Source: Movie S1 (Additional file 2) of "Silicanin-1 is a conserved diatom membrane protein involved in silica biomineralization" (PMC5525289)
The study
Diatoms build their silica cell wall parts (valves and girdle bands) inside the cell, in silica deposition vesicles, and then export them. The authors study Sin1, a protein found in the biosilica of Thalassiosira pseudonana and predicted to span a membrane, and ask where it is in the cell and what it does.

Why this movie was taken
To follow Sin1 in a living cell around the time of valve formation. The cell expresses Sin1 with GFP on its C-terminal end, predicted to face the cytosol, under Sin1's own promoter. It is embedded in agarose with PDMPO, a dye that accumulates in silica deposition vesicles and stays trapped in newly made silica but does not stain mature silica. Panels, left to right: bright-field, Sin1-GFP (green), PDMPO (blue), merged (overlap cyan). Fluorescence images are spinning-disc confocal projections of nine planes 0.5 µm apart. Frames are 3.5 min apart, from -213.5 to 133.0 min; the authors set zero afterwards. Scale bar 2 µm.

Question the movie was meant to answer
Where is Sin1-GFP in the cell over time, and how does its location relate to that of newly made silica?

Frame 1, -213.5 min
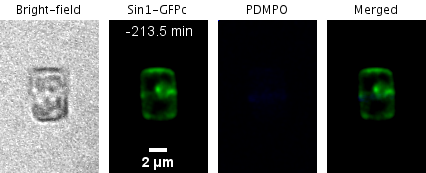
A single *Thalassiosira pseudonana* cell lies in girdle view, its two valves capping the ends of a cylinder and girdle bands wrapping the sides. A diatom cannot enlarge this rigid case by stretching it. It lengthens by adding girdle bands, then divides inside the case, and each daughter builds a new valve at the division plane. Each silica piece forms in a membrane-bound silica deposition vesicle (SDV) and is exocytosed. Because Sin1 is predicted to span a membrane with its GFP-tagged end in the cytosol, the tag should report the protein's position at the cell surface, in transit or around an SDV. PDMPO tests whether any Sin1 accumulation coincides with new silica.

At this point the cell is undivided and probably in interphase, since no septum or valve-like PDMPO plate crosses it. Sin1-GFP outlines the periphery, most strongly beneath the valves, which fits a plasma membrane pool, although the projection cannot separate membrane from adjacent wall. A bright internal focus and a patch at mid-girdle suggest an endomembrane pool, perhaps Golgi or transport vesicles. The unlabelled areas are probably chloroplasts or vacuole. PDMPO marks only a faint mid-cell band, possibly recent girdle silica, so valve formation does not appear to have begun.

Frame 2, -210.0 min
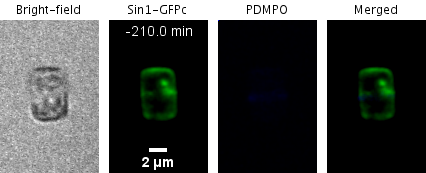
The cell is still between valve-building episodes, and only its interior is moving. The internal Sin1-GFP focus now lies roughly 1 µm closer to one valve and nearer the side wall, while Sin1 along the cell periphery and at mid-girdle keeps its place. The mobile signal therefore probably belongs to an endomembrane compartment, such as Golgi or a cluster of carriers, rather than to protein anchored at the surface. Bright-field supports some cytoplasmic rearrangement, because the organelle contrast inside shifts while the valves stay fixed.

A net step this small over 3.5 min does not show directed delivery. Single vesicles on cytoskeletal tracks in other cells can cover this distance in seconds, so drift of a larger organelle, or one set of carriers replacing another, would fit equally well.

The faint PDMPO band at mid-cell is unchanged and does not follow the Sin1 focus, so this focus shows no sign of being a silica-filled SDV.

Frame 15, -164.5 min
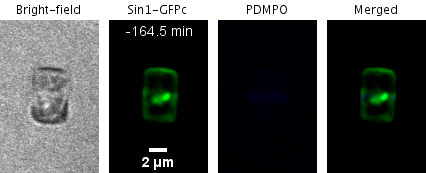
The cell transiently gathers Sin1 into a probable ring at mid-girdle, most likely while making a girdle band. The internal Sin1 focus first reaches the girdle on one side (by -203 min). Bright Sin1 spots then mark both flanks, joined by a line, as expected for a ring seen edge-on. They intensify through -171.5 min and collapse within one frame, by -168 min, while the central pool persists. The ring and pool are therefore separable, and the pool could be the Golgi or carriers supplying the ring.

As the ring grows, Sin1 beneath the valves falls, by about 40% at one end and less at the other, and it begins to recover once the ring is gone. The cell surface and the ring may therefore exchange Sin1: recruitment while a girdle-band SDV forms, and return after exocytosis. Loss of the GFP tag alone would not explain the recovery.

The ring never narrows, which argues against a cleavage furrow. It shares its plane with the PDMPO band, which remains faint; its slight brightening at the flanks while the ring is strongest is small enough to be Sin1 signal spilling over, so a girdle-band SDV is plausible but unproven. The cell is perhaps 0.3 µm longer, and no valve-like PDMPO plate has appeared.

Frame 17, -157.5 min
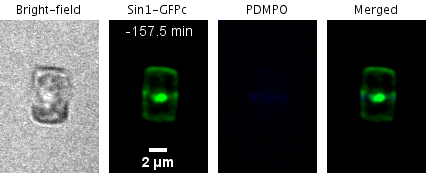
The Sin1 endomembrane pool gathers into one compact body at the cell centre, in the mid-girdle plane. At -164.5 min it is an elongated cluster, brightest toward one side. By -161 min its bright end has reached almost to the side wall, and 3.5 min later the signal is a single, brighter focus roughly 0.8 µm back inward. This is probably Golgi or clustered carriers regrouping, perhaps beside the nucleus, though the nucleus is not labelled. New synthesis could add brightness, but an elongated pool turning end-on in the projection would look similar. Organelles shift too: a refractile body in bright-field moves toward mid-cell.

The approach to the wall leaves no lasting local Sin1 build-up. Small Sin1 spots remain on both flanks with a faint line between them, so some girdle-associated protein persists, well short of the earlier ring. PDMPO is unchanged and does not follow the focus, so Sin1 is concentrating without detectable new silica. No septum or new valve is visible.

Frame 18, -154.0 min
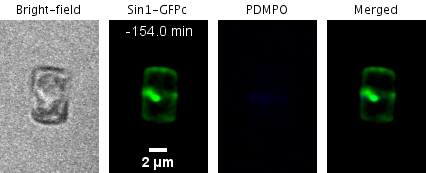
The Sin1 endomembrane pool stretches out again. The compact central focus of -157.5 min becomes an oblique streak, with its brightest end still near the cell centre and the other end reaching the girdle on one side. This reversal within 3.5 min weakens the idea that new synthesis brightened the focus. A persistent elongated compartment that turns or changes shape fits better, such as Golgi stacks or a row of carriers, though a brief burst of carriers moving toward the girdle could look the same.

In bright-field, the clear central region also becomes a slanted strip running roughly parallel to the streak, between darker bodies that are probably chloroplasts. The pool may therefore occupy a cytoplasmic corridor whose shape follows organelle movement.

Sin1 at the opposite flank remains modest, so the strong ring has not re-formed. PDMPO stays faint at mid-girdle, without a streak matching Sin1, giving no sign that this compartment contains new silica. The cell remains undivided.

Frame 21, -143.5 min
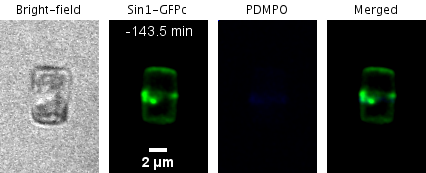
The Sin1 endomembrane pool now appears as two bodies, one against the girdle on one side and the other about 1 µm inward. By -150.5 min the streak has already resolved into two lobes, the inner one brighter. By -147 min the lobe at the wall has become equally bright, and at -143.5 min both persist, the outer one spread along the wall. Separate Golgi stacks or carrier clusters would explain this better than one rigid compartment turning, though thin connections could be unresolved.

Sin1 at the opposite flank is slightly brighter, with a faint line across mid-girdle. This could be the start of another ring like the one before -168 min, but it is still lopsided and weaker.

The clear cytoplasmic corridor has swung to the opposite slant as the probable chloroplasts shifted, while the two Sin1 bodies keep the old streak's tilt. This weakens my suggestion that the corridor shapes the pool. PDMPO remains a faint girdle band, so neither body shows detectable new silica, and the cell remains undivided.

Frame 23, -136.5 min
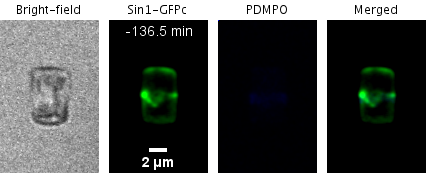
The Sin1 endomembrane pool joins up again and shifts its weight toward the girdle. By -140 min the two bodies have become one oblique streak running inward from the side wall. By -136.5 min a compact focus sits at the wall, and the inner part has thinned into a dimmer tail. The two bodies were therefore probably linked or closely aligned parts of one flexible compartment, more so than I allowed earlier. Carriers moving outward would explain the shift, but so would Golgi elements regrouping or overlapping in the projection.

The tail now bends into a shallow V, with a faint arm rising toward the opposite flank. It could be skirting the nucleus, since Golgi stacks surround the nucleus in many diatoms, but no nuclear marker tests this.

Sin1 keeps a smaller spot at the opposite flank, so any girdle ring remains lopsided. The probable chloroplasts rearrange again, opening the clear cytoplasm lengthwise. PDMPO is unchanged, so the wall focus brings no detectable new silica, and the cell remains undivided.

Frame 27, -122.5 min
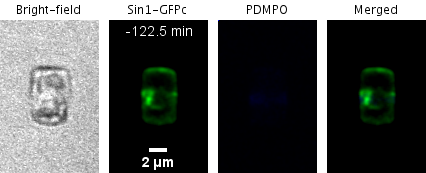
The Sin1 endomembrane pool breaks up again and spreads from the girdle toward one valve. By -133 min a small elongated body lies apart from the wall focus, on that valve's side. At -129.5 min the two form a chain along the wall, and at -126 min a gap reopens. By -122.5 min two unequal foci sit just inside the wall, with a faint arc curving inward. Repeated splitting and rejoining fits several Golgi elements or carrier clusters better than the single flexible compartment I favoured last time. The arc could again be skirting the nucleus, which remains unlabelled.

Sin1 at both girdle flanks fades, so the lopsided signal I suggested might begin another ring has not matured into one. Dispersal or retrieval could explain the loss; bleaching alone would not, since Sin1 beneath the valves dims much less.

Organelles, probably chloroplasts, shift around the clear mid-cell cytoplasm. PDMPO remains a faint, uneven girdle band and does not follow the displaced Sin1 bodies, so they show no detectable new silica. The cell remains undivided.

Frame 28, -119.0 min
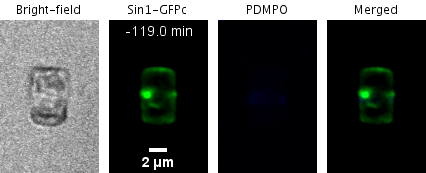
The Sin1 endomembrane pool regroups, with most of it now in one compact, brighter body against the girdle. The two unequal foci of -122.5 min have become this single body plus a dimmer oblique streak about 1.5 µm away, deeper in the cell and toward one valve. The second focus may have merged with the wall body while the curved arc shortened into the streak, but 3.5 min is too long to trace individual pieces. This again fits several Golgi elements or carrier clusters that meet and part. Overlap in the projection could account for some of the extra brightness.

Sin1 also recovers slightly at the opposite flank, level with the bright body. The fading I described last time was therefore not lasting, and some protein stays associated with the girdle, although no even ring has formed.

The probable chloroplasts shift and narrow the clear mid-cell cytoplasm. PDMPO is still a faint girdle band with no peak at the Sin1 body, so this gathering shows no detectable new silica. The cell remains undivided.

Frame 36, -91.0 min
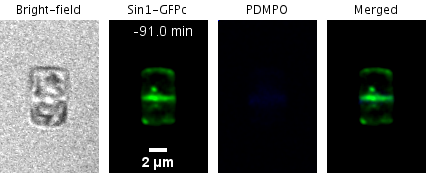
The cell divides, and Sin1 builds up across the new boundary between the daughters. First the Sin1 wall body disperses, leaving small, similarly bright spots at both girdle flanks at -108.5 min, probably a second ring, weaker than the first. By -105 min two compact inner bodies lie about 1.5 µm apart, bordering rounded clear cytoplasm; this may be Golgi being shared out during mitosis, though chromosomes are unlabelled. The flank pair is gone by -98 min, and Sin1 beneath both valves brightens until -94.5 min, as it did after the first ring. A second girdle band may have been released just before division, although the dispersing pool could also feed the surface.

The switch is then fast. At -94.5 min the foci have dimmed, a faint Sin1 line crosses mid-cell, and bright notches indent both flanks in bright-field. By -91 min a clear gap separates two protoplasts and a strong, continuous Sin1 line spans it, with a focus remaining on one side and a weaker one on the other. The notches suggest a furrow closing inward from the plasma membrane.

Two apposed daughter membranes would contribute to the line, but fresh delivery of Sin1, perhaps toward early valve SDVs, probably adds to it. PDMPO still shows only the faint girdle band at this level, so Sin1 arrives before any detectable valve silica.

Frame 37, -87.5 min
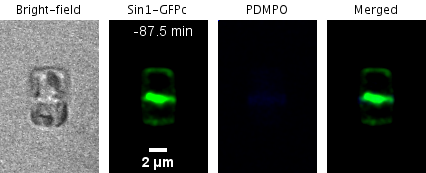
Sin1 is now pouring into the division plane. In 3.5 min the thin line between the daughters has become a thick, intensely bright band, and the separate foci beside it are gone or hidden in its glare. The endomembrane pool has probably moved up to the new membranes and begun delivering Sin1 there, as expected if each daughter is assembling a valve SDV just beneath its cleavage membrane. This strengthens the case for fresh delivery, since two apposed membranes alone would not explain so large a gain.

The band is tilted and heavier on one side, so Sin1 may include carriers still queued at the plane rather than only flat SDV membranes; the two daughters' contributions cannot be separated. Sin1 beneath the old valves and along the sides dims, suggesting some is recruited from the cell surface. Bleaching is a poor explanation, because the same surface signal showed no steady decline through the previous two hours of imaging.

A dark body, probably a chloroplast, shifts toward the old valve in one daughter. PDMPO remains a faint girdle band, so Sin1 still leads detectable valve silica.

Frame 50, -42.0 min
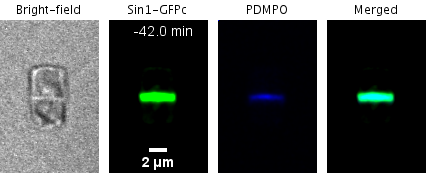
The daughters are now building valve silica, and Sin1 was in place first. Sin1's tilted, lopsided band levels into a flat plate by -73.5 min, then widens more slowly until it spans the cell with squared ends at -42 min. Carriers that had queued at the plane have probably fused into SDVs expanding beneath the cleavage membranes. A faint PDMPO line appears in the plane by about -80 to -77 min, 10 to 14 min after the first strong Sin1 line. At first it is weak enough for Sin1 spillover to contribute, but from about -70 min it brightens steadily and stays concentrated within the Sin1 plate, as new silica should. Sin1 could therefore help prepare the SDV membrane for silica, though timing alone does not show this.

PDMPO is strongest centrally, which fits the centre-outward valve growth known in *Thalassiosira*, but a disc projected edge-on would also look brighter there. The two new valves remain unresolved.

A faint Sin1 tail leaves the plate in one daughter from about -80 min, and by about -63 min the other has a small bump, probably Golgi still supplying it. Peripheral Sin1 nearly disappears, more than 90% down from its level before division. After about two hours without a steady decline, this fits recruitment far better than bleaching.

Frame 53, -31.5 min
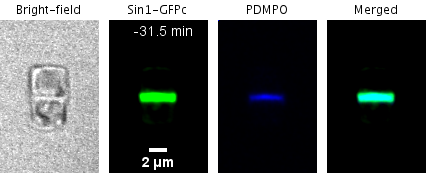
The daughters keep adding silica to their valves, but the Sin1 plate has almost stopped growing. Sin1 already spans the case at about 4 µm and gains barely any width in 10.5 min, so the SDVs have probably reached their full diameter against the girdle. PDMPO rises by roughly 40% along the same plate, proportionally more toward its ends, so the overlap evens out, as expected if silica is filling in the outer valve and thickening within a membrane outline already set. The display looks saturated for Sin1, so continued delivery into the plate could go unseen.

Sin1 leaves only faint traces beside the plate and along the old walls, so most of the visible protein stays with the forming valves. Nothing yet suggests exocytosis: Sin1 and PDMPO remain together, and the two valves are still unresolved. The clear line between the daughters is more continuous in bright-field, which may reflect maturing valves or a slight focus change. Organelles, probably chloroplasts, continue to rearrange within each daughter.

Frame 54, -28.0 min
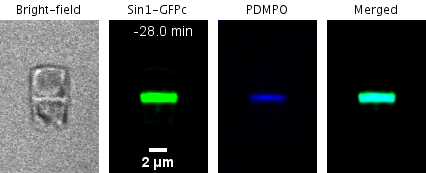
The daughters are holding the valve-building state, with no visible step toward releasing their valves. Sin1 keeps its full-width plate across the case, and PDMPO lies along the same plate at about the same brightness, still strongest centrally. Any silica added in 3.5 min is too little to separate from frame-to-frame variation. The steady width supports the idea that the SDVs have reached their full diameter, leaving silica to thicken or fill in detail within them.

In one daughter, a very faint Sin1 streak extends inward from the plate. It could be Golgi or carriers still supplying the SDV, but it is close to background. The boundary between the daughters looks thinner and straighter in bright-field, which would suit a stiffening pair of valves, although the image's overall contrast also changes, so focus or illumination could explain it. Sin1 and PDMPO have not separated, so there is still no sign of exocytosis.

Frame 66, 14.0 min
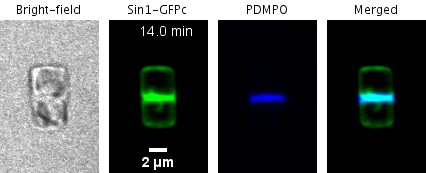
The daughters now appear to exocytose their new valves, one a few minutes before the other. Until 0 min Sin1 holds its full-width plate while PDMPO at least doubles along it, as silica is still being added. By 7 min Sin1 has spread around one daughter's whole periphery, with only a faint outline in the other; by 10.5 min both are outlined, and by 14 min the Sin1 plate is clearly weaker. PDMPO stays at the division plane, so Sin1 and silica separate for the first time. It also dims by about a quarter, perhaps as dye leaves the acidic SDV lumen, though less Sin1 spillover could contribute.

Once the SDV membrane becomes continuous with the cell surface, Sin1 could diffuse around the protoplast, which membrane proteins can do in minutes at this scale. Electron tomography of this species suggests that the inner SDV membrane becomes the new plasma membrane while the outer membranes disintegrate, and it caught sister cells slightly out of step (PMC9886994). The staggered timing here argues against display rescaling or new synthesis. The return, to about the level before division, also shows that bleaching did not cause the earlier peripheral loss.

Sin1 remaining at the plane may lie in the membranes beneath the new valves or still be attached to silica. A short Sin1 streak inside the second daughter could be Golgi.

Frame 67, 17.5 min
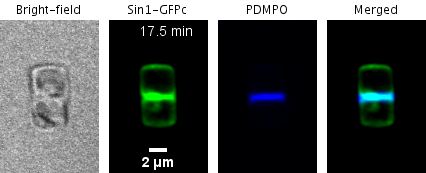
The daughters settle into the state after probable valve release, with little further Sin1 leaving the division plane. Sin1 still outlines both protoplasts at about the same strength as 3.5 min earlier, so the fast spread around the periphery seems to be over, as expected once protein in a newly joined membrane has mixed. PDMPO stays as a full-width plate at the plane, which fits silica that is locked in place while part of the Sin1 pool is free to move. The bright Sin1 that remains there is probably retained in the membranes beneath the valves or still attached to silica; the two faces cannot be resolved.

In the second daughter, the Sin1 streak has become a small rounded patch just beneath its new valve, off to one side. Golgi resuming its interphase form would fit. Membrane retrieved after exocytosis is less likely, because electron microscopy of this species saw no endocytic uptake at this stage (PMC9886994). PDMPO does not mark the patch. Probable chloroplasts keep shifting in both daughters, which have not separated.

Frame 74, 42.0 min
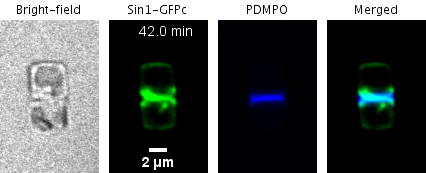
The daughters lose Sin1 from the cell surface while it gathers beside the new valves. From about 21 to 42 min the peripheral Sin1 outline fades by a third to a half, while bright spots grow at both flanks just to either side of the plane, giving the Sin1 signal a bow-tie shape by 42 min. The settled state I described last time was therefore brief. Surface Sin1 fell in the same way as earlier structures filled, so it is probably being recruited again. Paired flank spots could be rings seen edge-on, perhaps early girdle-band SDVs in each daughter, but Golgi carriers would also fit, and retrieved membrane is possible though less likely. Bleaching would not explain the local gain.

PDMPO stays a plate, with at most a faint flare at its ends that Sin1 spillover could produce, so the valve silica is stable and Sin1 is increasingly distinct from it. In the second daughter, the Sin1 patch meets the plate and then reappears as a focus nearer the other flank, probably mobile Golgi.

The pair also lengthens by roughly 0.6 µm, mostly by 31.5 min. They may be starting to push apart within the parental girdle.

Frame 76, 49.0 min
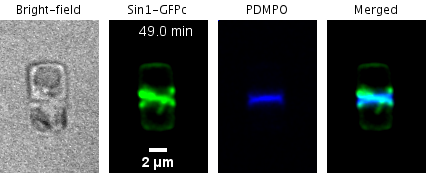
The daughters keep Sin1 concentrated beside the new valves, and its arrangement there is now fairly stable. Each daughter holds a Sin1 spot at both flanks, just off the division plane, in every frame from 42 to 49 min. This persistence fits a ring around each protoplast, such as an early girdle-band SDV, better than passing carriers, but retrieved membrane held at the valve rim remains possible.

The rest of the Sin1 pool stays mobile. In the first daughter the heavy signal on one side shifts outward into a compact mass against the wall, probably Golgi or carriers overlapping the flank spot. In the second, the inner streak shortens toward the valve at 45.5 min and extends inward again by 49 min, as earlier Golgi-like streaks did.

PDMPO remains an unchanged plate and does not mark the flank spots, though weak girdle silica could be lost beside the bright valves. The pair has not lengthened further, so the push apart I suggested has paused.

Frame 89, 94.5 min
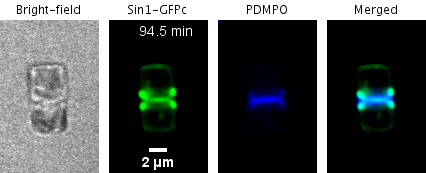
Both daughters are probably building their first girdle bands, and new silica now supports that reading. Sin1 at the flanks matures from uneven spots into four compact, bright ones, two per daughter, with a dimmer line or haze between each pair, as expected for a ring seen edge-on. At 49 min PDMPO was a nearly straight plate. From about 60 min its ends flare more clearly, and by 80.5 to 94.5 min they extend along the flanks toward the Sin1 spots, while total PDMPO near the plane rises by about 20%. Some of the flare may be Sin1 spillover, but Sin1 again seems to gather before detectable silica. This favours girdle-band SDVs over the retrieved membrane I kept open, although silica at the valve rims could look similar and the SDVs are unresolved.

Sin1's heavy one-sided mass in the first daughter shrinks and spreads inward between 56 and 73.5 min, while the line at the valves thins. Golgi or carriers have perhaps supplied the rings; only faint inner Sin1 patches remain. The pair does not lengthen measurably, so band formation has not yet been followed by visible separation.

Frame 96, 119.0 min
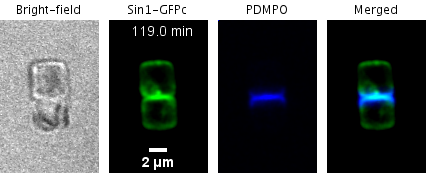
Both daughters now appear to release their first girdle bands, again one before the other. Sin1 holds all four flank spots until 98 min. By 101.5 min the first daughter has lost one, while the opposite spot swells into a large mass that probably includes an inner Golgi-like patch already moving toward it. Its outline brightens by 105 min, and by 108.5 min both its spots are gone. The second daughter keeps its pair until then, loses both by 112 min and brightens around its own periphery.

This repeats the sequence at valve release: opening of the SDV to the cell surface would free Sin1 to spread, while silica stays put. PDMPO dims by nearly a fifth as the Sin1 spots vanish, from loss of dye in the SDV lumen or of Sin1 spillover, but its flared ends persist in weaker form. That supports new girdle silica and makes exocytosis likelier for the rings lost by -168 and -98 min too.

Sin1 keeps both outlines and a strong line at the valves through 119 min, plus faint, shifting inner patches, probably Golgi. The pair has not clearly separated.

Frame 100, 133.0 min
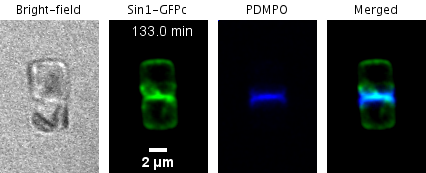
The first daughter gathers Sin1 again, perhaps for a second girdle band, while silica stays where it was laid down. Its inner Sin1 patch curves into a small loop beside the new valve at 122.5 min, possibly Golgi around the unlabelled nucleus. The loop then blurs, and Sin1 builds up at the adjacent flank by 129.5 min. By 133 min a weaker spot and a faint line toward the opposite flank suggest a lopsided ring, but an earlier signal like this faded without maturing, so another band remains a guess. The second daughter has faint, shifting streaks, probably Golgi, and only a weak Sin1 spot at one flank, so it still lags.

PDMPO keeps its plate and flared ends without marking the new Sin1 spots. Sin1 still lines the valves and outlines both protoplasts, which have not separated. Across the movie, Sin1 gathers before detectable silica and partly redistributes after probable exocytosis. This fits a recycled SDV membrane protein but does not show that Sin1 drives silica formation.

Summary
A diatom divides inside its rigid case, and each daughter builds a new valve in a silica deposition vesicle (SDV) before exporting it. From -213.5 to about -105 min the undivided cell keeps Sin1 at its periphery and in a mobile internal pool, probably Golgi or carriers. A mid-girdle ring of Sin1 builds while Sin1 beneath the valves dims, then vanishes by -168 min as that signal recovers; a weaker, probable second ring is gone by -98 min. Division becomes visible between -94.5 and -91 min, and Sin1 floods the division plane by -87.5 min while peripheral Sin1 dims. A faint PDMPO line appears there by about -80 to -77 min and brightens steadily from -70 min, and the Sin1 plate spans the cell by -42 min. Sin1 reappears around one daughter by 7 min and the other by 10.5 min, while PDMPO stays put but dims, as expected if the SDVs open to the cell surface. From about 21 min Sin1 gathers at the flanks. PDMPO flares toward these spots from about 60 min, and the spots disappear between 101.5 and 112 min, probably as girdle bands are released. By 133 min the daughters remain joined and one gathers Sin1 again.

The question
Sin1-GFP moves from the cell periphery and internal compartments to the division plane, overlaps the new valve silica there, and partly returns to the periphery afterwards. The movie shows this order clearly: Sin1 without valve PDMPO at -87.5 min, both in one plate from about -70 to 0 min, and Sin1 outlining the daughters while PDMPO stays fixed at 14 and 17.5 min. The lead of Sin1 over PDMPO is only about 10 to 20 min, and Sin1 spillover blurs when PDMPO first rises. The movie answers only partly where Sin1 sits at molecular scale. SDV membrane, plasma membrane, silica and the two sister valves are not resolved, and exocytosis is inferred. The cytosolic tag may also miss any part of Sin1 cleaved off into silica. The movie does not test function; in other work, Sin1 knockouts have less biosilica and weaker cell walls (PMC6599040).

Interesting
1. Sin1 probably cycles between plasma membrane and SDV. Peripheral signal falls by more than 90% as the plate forms and returns in minutes after release, with smaller falls as girdle structures form and rises as they vanish. Bleaching cannot explain this, since the surface signal showed no steady decline through two hours before division. I am fairly confident; new synthesis could contribute. Electron tomography suggests the inner SDV membrane becomes the new plasma membrane, with no sign of endocytic retrieval (PMC9886994), so the return need not involve vesicle recycling. Photoconverting peripheral Sin1 before division and following it into the plate would test the inward step.

2. Sister daughters appear to export silica slightly out of step. The same daughter leads at the valves (by 7 versus 10.5 min) and at the girdle bands (101.5–108.5 versus 112 min). The valve offset is only one frame. In the study's Hoechst-stained cell both daughters brighten within one 3.8 min interval, so the lag may not be general, although tomography has caught a slightly unsynchronised pair (PMC9886994). Many divisions, with an independent plasma membrane marker and faster imaging, would show whether it is consistent.

3. Sin1 probably also serves girdle-band SDVs. Flank spots precede flared PDMPO, then vanish as the outline brightens. I am moderately confident here, less so for the two rings before division, which lacked a clear PDMPO gain. Correlative electron microscopy at the spot stage would test this.

